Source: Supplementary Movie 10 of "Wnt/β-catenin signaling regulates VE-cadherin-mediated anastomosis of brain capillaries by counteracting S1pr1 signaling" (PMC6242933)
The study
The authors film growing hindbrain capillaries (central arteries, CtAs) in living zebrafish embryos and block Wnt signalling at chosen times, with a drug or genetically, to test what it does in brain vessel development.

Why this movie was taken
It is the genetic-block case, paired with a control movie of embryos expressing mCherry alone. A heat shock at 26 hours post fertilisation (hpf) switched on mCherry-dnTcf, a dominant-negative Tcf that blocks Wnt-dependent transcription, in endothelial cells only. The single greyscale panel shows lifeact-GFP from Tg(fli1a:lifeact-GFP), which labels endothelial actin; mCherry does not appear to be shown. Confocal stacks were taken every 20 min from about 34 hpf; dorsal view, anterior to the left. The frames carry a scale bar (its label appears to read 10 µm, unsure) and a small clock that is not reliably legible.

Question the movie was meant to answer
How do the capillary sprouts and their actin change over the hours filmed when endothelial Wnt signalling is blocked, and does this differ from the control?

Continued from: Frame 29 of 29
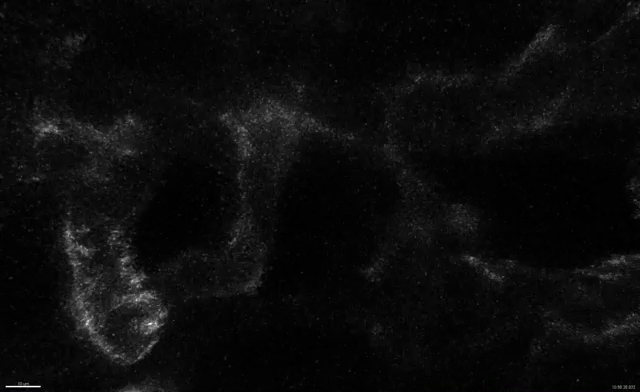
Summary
Central arteries form when endothelial tip cells leave the hindbrain channel, probe with actin-rich filopodia, adhere to a partner and open a shared lumen. Here endothelial dnTcf was induced about eight hours before filming. Times count from the first frame at 20 min per frame; the movie's own clock, where legible, confirms that step but runs about 1 h 40 min ahead (10:58 at the end), so the first frame may be somewhat later than 34 hpf. Two dim strands already spanning the gap at the start are probably older channel-to-basilar-artery connections, which precede central arteries [PMC4456509].

During the first 2 h 20 min (frames 1–8), sprouts kept initiating and invading, and the first sprout set an actin-rich foot at the midline. Side contacts were repeatedly made and lost. By 3 h 20 min (frame 11) the posterior sprout's arm reached the first sprout's stalk, and it persisted while the neighbouring strand and anterior bridge were lost from view. A sleeve with two F-actin margins appeared in the link by 5 h 20 min (frame 17). The posterior stalk stayed about 5 µm wide until 7 h 20 min (frame 23), then opened to 15–17 µm by 8 h 20 min (frame 26), probably completing a loop that held to 9 h 20 min (frame 29). No new midline opening or blood flow was visible.

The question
With Wnt-dependent transcription blocked, sprouts still initiated, migrated and assembled dynamic F-actin (frames 1–10), so the block did not abolish invasion. One lateral link formed and probably lumenised, so anastomosis was not prevented, but it was slow: about 4 h 20 min to 5 h from contact (frame 11) to an open loop (frames 24–26). In the paired mCherry control movie, a comparable link took about 2 h to 2 h 20 min from contact to an open loop, and a drug-control movie took about 1 to 1 h 45 min. In the movie with the Wnt inhibitor IWR-1, a link remained without a comparable open tube for about 8 h. The authors report under 2 h on average in controls. Together these support delayed anastomosis with normal sprouting. Failed side contacts are weaker evidence, because control sprouts also retract processes and leave some links unopened. This is one embryo per condition, actin alone cannot prove junctions, and dnTcf levels in individual cells are unseen.

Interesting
First, the delay lay late in the process. The sleeve began about 2 h after contact here and about 1 h 40 min after contact in the control, but spreading it through the second sprout took a further 2 h 20 min to 3 h here against 20–40 min there. The lateral link also seemed to open from both ends: from the first sprout (frames 17–23), then a wedge from the channel side (frame 24). Tcf-dependent transcription may matter more for joining lumens across the contact than for touching or starting one. Confidence is low to moderate, from one link each; VE-cadherin and luminal-membrane reporters with microangiography in several embryos would test it.

Second, the posterior sprout's midline tip withdrew by roughly 20–25 µm in 40 min as its lateral arm met the first sprout (frames 10–12). A contact may suppress competing protrusions nearby, perhaps through junctional control of Rac. But the same sprout's base sent long processes outward at that time (frames 12–16), and its branch point later probed the midline again (frames 14–17), so any suppression was local and brief. Confidence is low. Laser-cutting the arm should restore midline protrusion if this is right.

Third, the first sprout widened greatly but ended blunt at the midline, where two actin arcs formed a ring-like outline (frames 26–29). The control sprout carries a similar ring at the same kind of site, so it is probably a normal feature rather than an arrest caused by the block. It could be a junctional ring, of the kind known to enclose a luminal pocket at new contacts [PMC8380458], a lumen pocket or folded cortex. Confidence in its identity is low. VE-cadherin and ZO-1 reporters with longer filming could show whether it later opens.

